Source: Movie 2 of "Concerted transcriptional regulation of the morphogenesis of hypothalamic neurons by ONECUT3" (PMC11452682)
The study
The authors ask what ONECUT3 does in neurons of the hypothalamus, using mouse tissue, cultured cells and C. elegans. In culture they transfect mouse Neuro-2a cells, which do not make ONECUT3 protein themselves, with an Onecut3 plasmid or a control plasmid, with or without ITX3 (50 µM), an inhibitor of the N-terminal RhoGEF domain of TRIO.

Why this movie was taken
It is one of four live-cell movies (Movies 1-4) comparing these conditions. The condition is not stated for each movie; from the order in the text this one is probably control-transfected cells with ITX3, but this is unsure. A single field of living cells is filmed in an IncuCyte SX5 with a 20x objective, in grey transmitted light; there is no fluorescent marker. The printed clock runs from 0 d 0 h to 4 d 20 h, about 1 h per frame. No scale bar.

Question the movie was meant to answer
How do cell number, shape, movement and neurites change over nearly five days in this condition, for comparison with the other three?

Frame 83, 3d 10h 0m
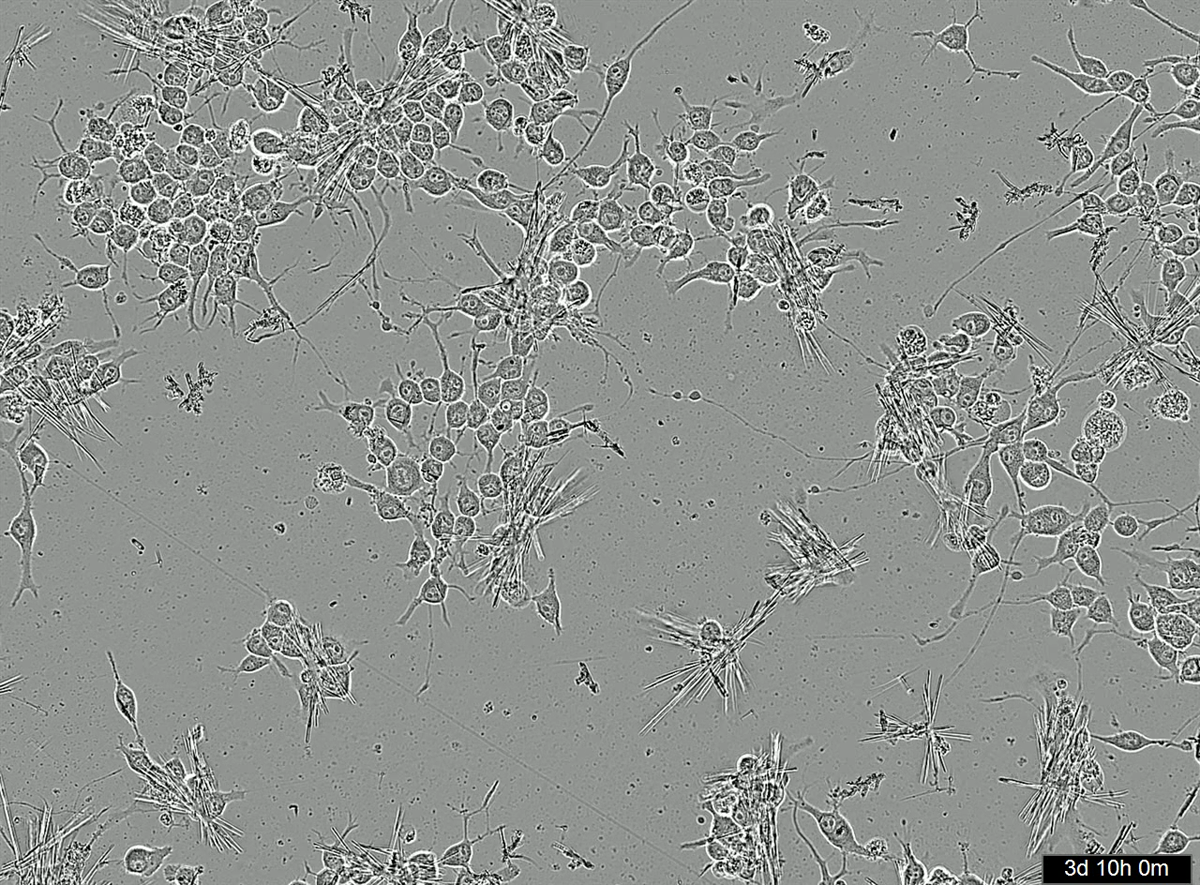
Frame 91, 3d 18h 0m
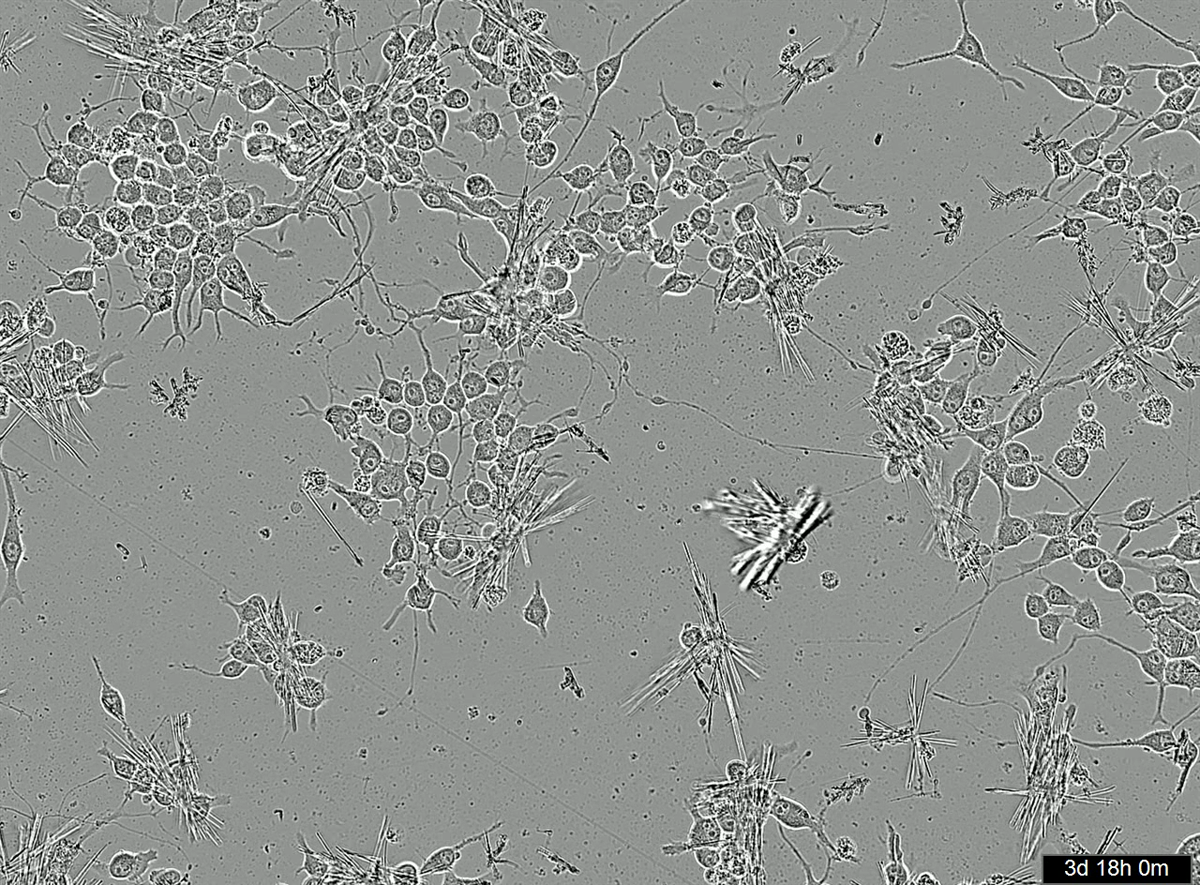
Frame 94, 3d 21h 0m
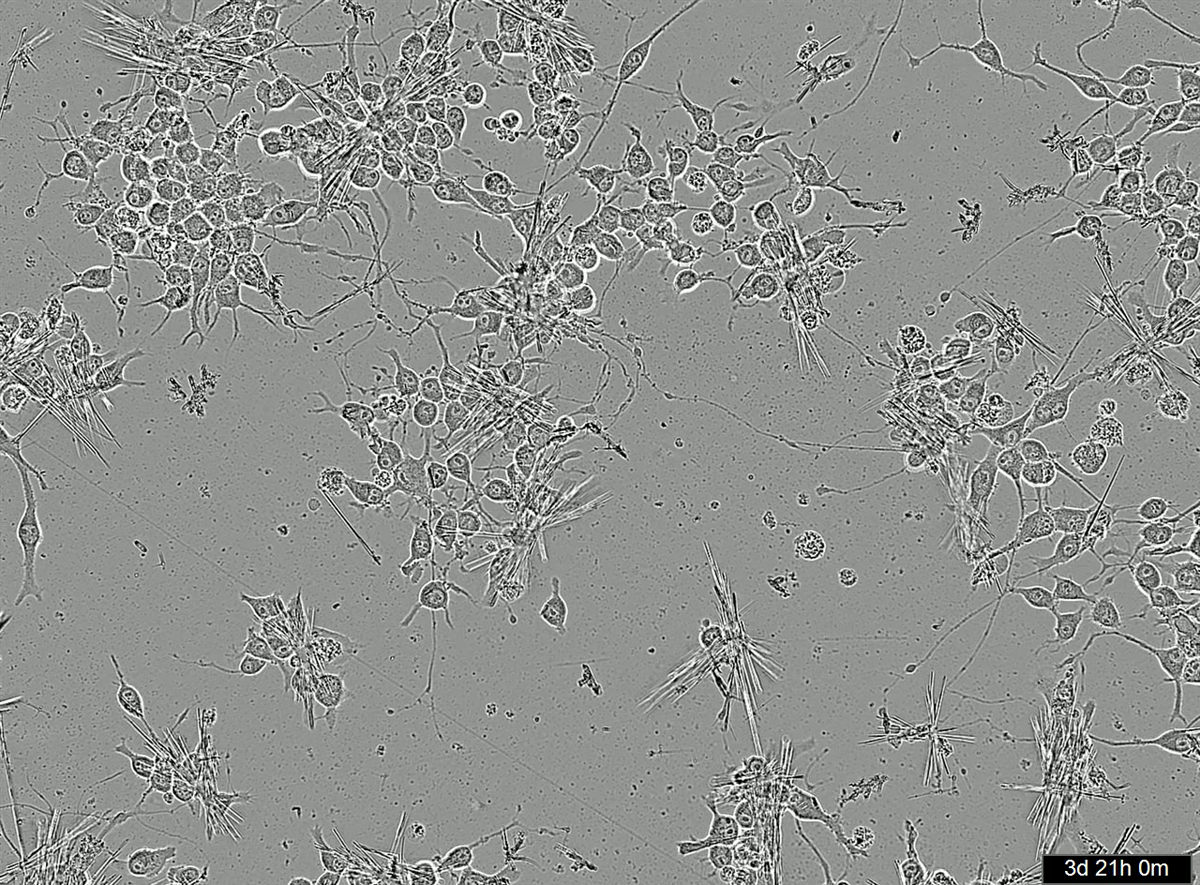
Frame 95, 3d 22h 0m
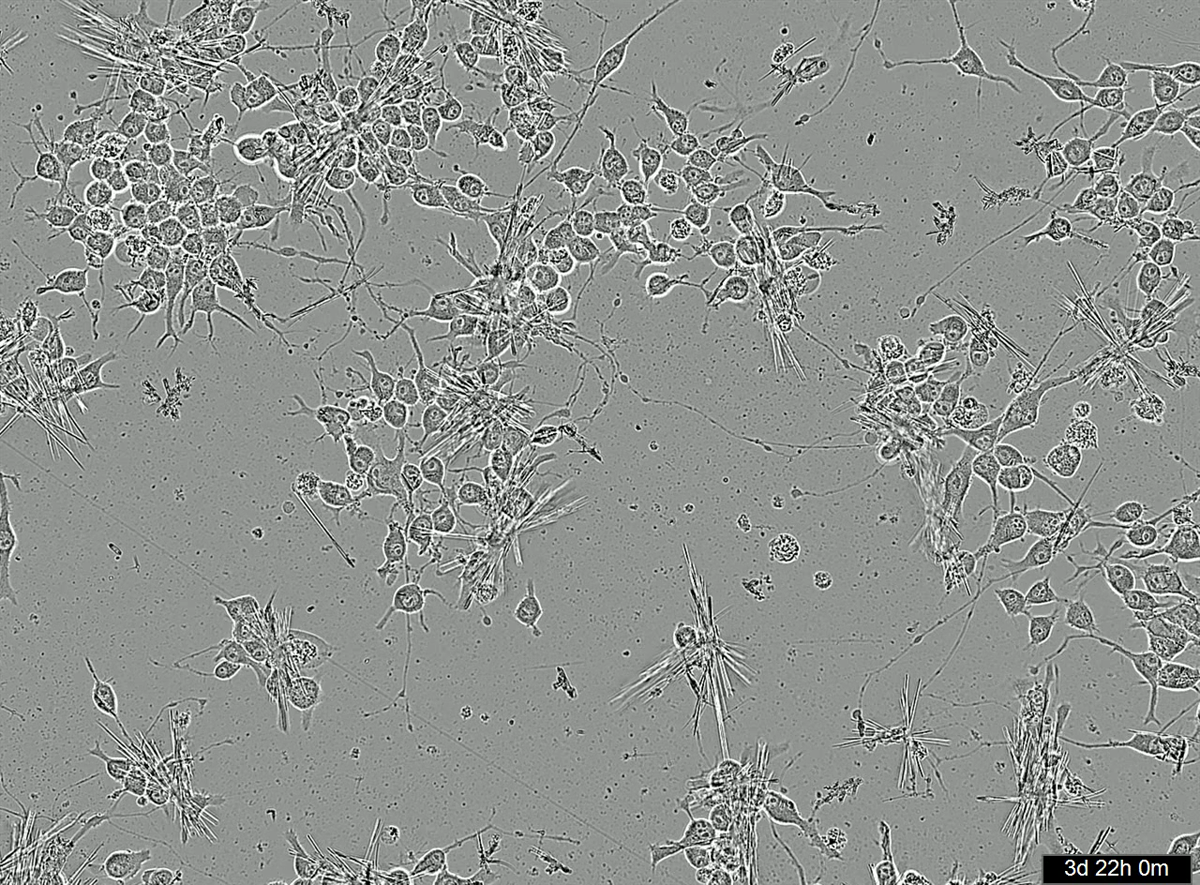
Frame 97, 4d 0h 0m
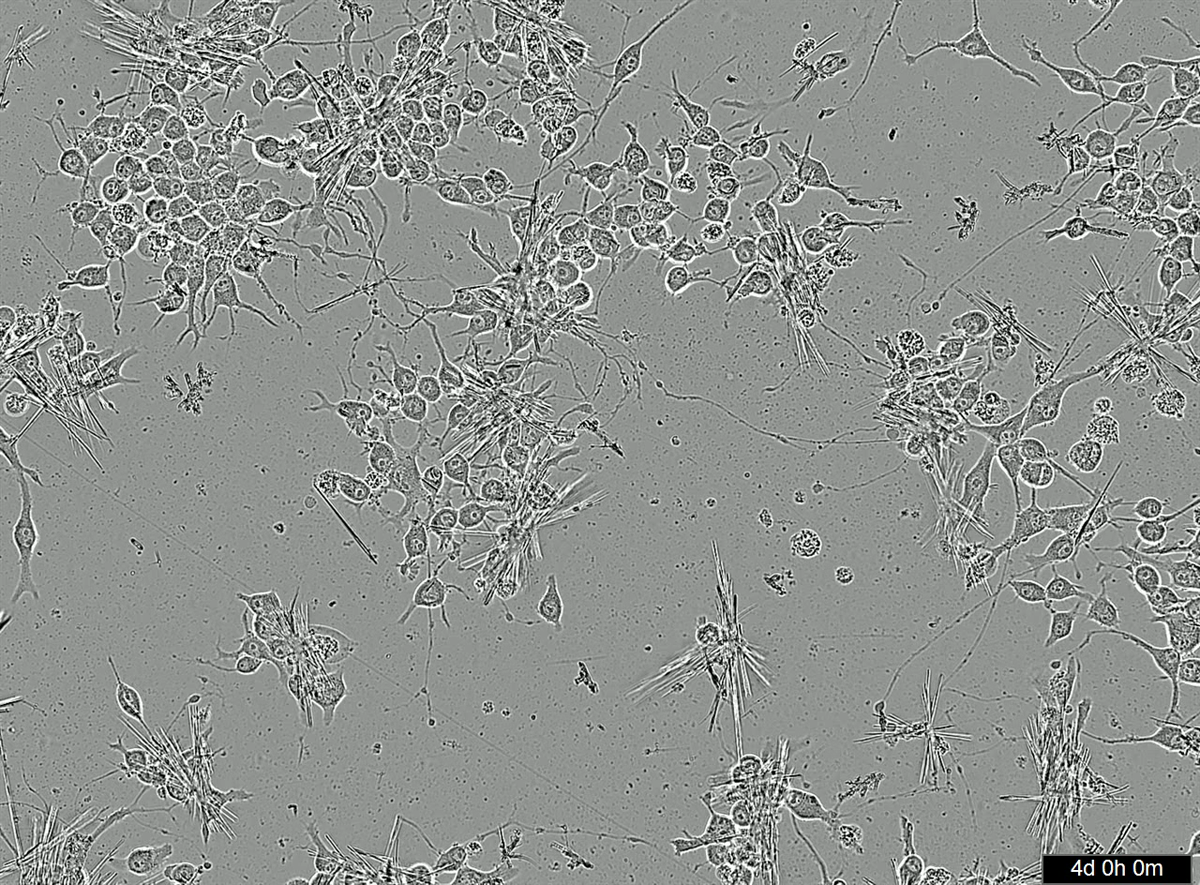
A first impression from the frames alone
A neurite anchors on a substrate crystal for about a day, and the crystal is later hauled into the island. Seen: a neurite tip advances to the small crystal by about 3d 0h, hooks at it, and the shaft looks straight and taut through about 3d 18h. An island-edge cell also touches the crystal. Between about 3d 20h and 4d 0h the crystal shifts toward the island by roughly two cell diameters relative to the nearby branched crystal, and the long strand no longer reaches it. Inference: the crystal acted as an adhesive anchor under tension, then cell traction won and pulled it in. This gives a direct, reference-marked case of cells collecting crystals, and suggests drug particles can alter neurite stability.

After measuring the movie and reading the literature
Neurite holds a crystal; a cell drags it
In a culture containing crystals (probably precipitated drug), one nerve-like process caught on a crystal stuck to the dish and held it for about a day, during which a neighbouring cell began to turn the crystal and then dragged it about two and a half cell widths into its group.

Neuro-2a cells here share the dish with needle-like crystals that appear during filming. The event is real but is one event, and its mechanical cause is untested: no cut, force readout or drug test exists in these movies.

A small crystal below the upper-left island grew in place and stayed fixed for over two days, even after an edge cell laid a process on it at about frame 60. At 2d 21h-22h a neurite from the right reached its hooked arm, ran past, came back and stayed. Over the next ten hours the shaft straightened, path/chord about 1.13 to 1.03, while the crystal moved 2 pixels or less. This fits an anchored, shortening neurite; straightness does not measure tension.

Three points of the first reading change. The crystal starts to turn at frame 81 (3d 8h), about twelve hours earlier than stated, and is then dragged about 70 pixels, some 2.5 cell widths, into the island by frames 97-98. Static references exclude drift. The neurite had not let go: a thin link is visible at 97-98, and what happens afterwards is ambiguous. And from frame 82 a rigid needle lies along the shaft, so its later straightness is not evidence.

Movie 4, the other movie with crystals, has one similar event: a process holds a crystal for about 62 hours, after which the crystal is drawn about 40 pixels to the process's own cell. Of 23 crystals followed there, 0 of 5 with no visible contact moved, 0 of 3 grazed ones moved, 6 of 14 clearly touched ones moved or were removed, and 8 of 14 touched ones stayed; one is unclear. Strictly scored this contrast is not significant (p = 0.11), so contact is a plausible but unproven requirement. Movies 1 and 3 show no such crystals in the frames viewed.

The best explanation is ordinary cell mechanics: a stuck crystal serves as an anchor and cell traction later frees it. Whether the edge cell or the neurite started the motion is open, since rotation began as the needle joined the neurite. Straight, tense neurites and dragging of partners are known; what is left as new is the crystal as the load. The source paper does not mention crystals in the passages found, although dark needles are visible in its OC3+ITX3 panel; Fig. 5 and Supplementary Fig. 10 do not show this condition. That the crystals are ITX3, or that they bias neurite measurements, is inference.

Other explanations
1. Stage drift or medium flow. Against: three references agree within about 0.6 px while the crystal rotates; 5 of 5 untouched Movie 4 crystals stay within 5 px. Brief flow acting on a loosened crystal is not excluded. About 3%.
2. The neurite, not the edge cell, pulled. For: rotation starts as the needle aligns with it at f81-82; from f89 to f93 the crystal lies along the line between the two; in Movie 4 the attached process's own cell is the puller. Against: net motion is toward the edge soma, not to the upper right. About 15-20% as main cause.
3. The neurite merely passes over the crystal. For: the tip runs past the arm at f71, as in Movie 4 at f37-38. Against: it returns to the arm, stays, and keeps the link while the crystal moves. About 10%.
4. The straight shaft is the rigid needle. True after f81; not before.
5. Crystal growth or dissolution mimics movement. Against: the hooked shape turns with the body. Under 5%.

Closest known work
Nearest opened: PMC3222678 (passages read). Straight neurite bundles between neuron clusters are taken as a sign of tension, and the cell exerting stronger force drags neighbours closer. Same: straightness, dragging. Differs: the load is cells, not a crystal. Left as new: only that the load is a crystal, in two events.

PMC4624864 (passages read): net growth-cone traction equals axon tension; measured on a substrate, no particle.

Abstract only: PMC3765355, growth-cone adhesions transmit force to coated beads held in an optical trap; PMC4168933, cortical neurons cluster at and attach to carbon nanotube structures.

Searches on drug crystals, ITX3 precipitation and precipitate artefacts gave no match. Neurites entangling nanotube islands is a memory lead that the search did not find.

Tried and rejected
- Drift, flow and crystal regrowth as the cause: not supported.
- My earlier claim that contact is necessary is withdrawn: strict scoring gives 0/5 against 6/14, p = 0.11, and of eight crystals first called free, three (J, O, S) have a neurite beside or grazing them.
- My earlier claim that the link is lost at f99 is withdrawn: a line from the hook is again seen at f100-104.
- Automatic tracking after f86 drifts along the process (correlation 0.14-0.6), so the final position is by eye.
- Tracker 'lost' is not proof of motion: K and M were lost but are in place. In Movie 2, c780, c800, 'smallcross' and 'rod' were lost too and are not counted as moved.
- Path trace at f71 jumped to a needle and was dropped.
- Pixel size is not given; distances are in pixels and soma widths.

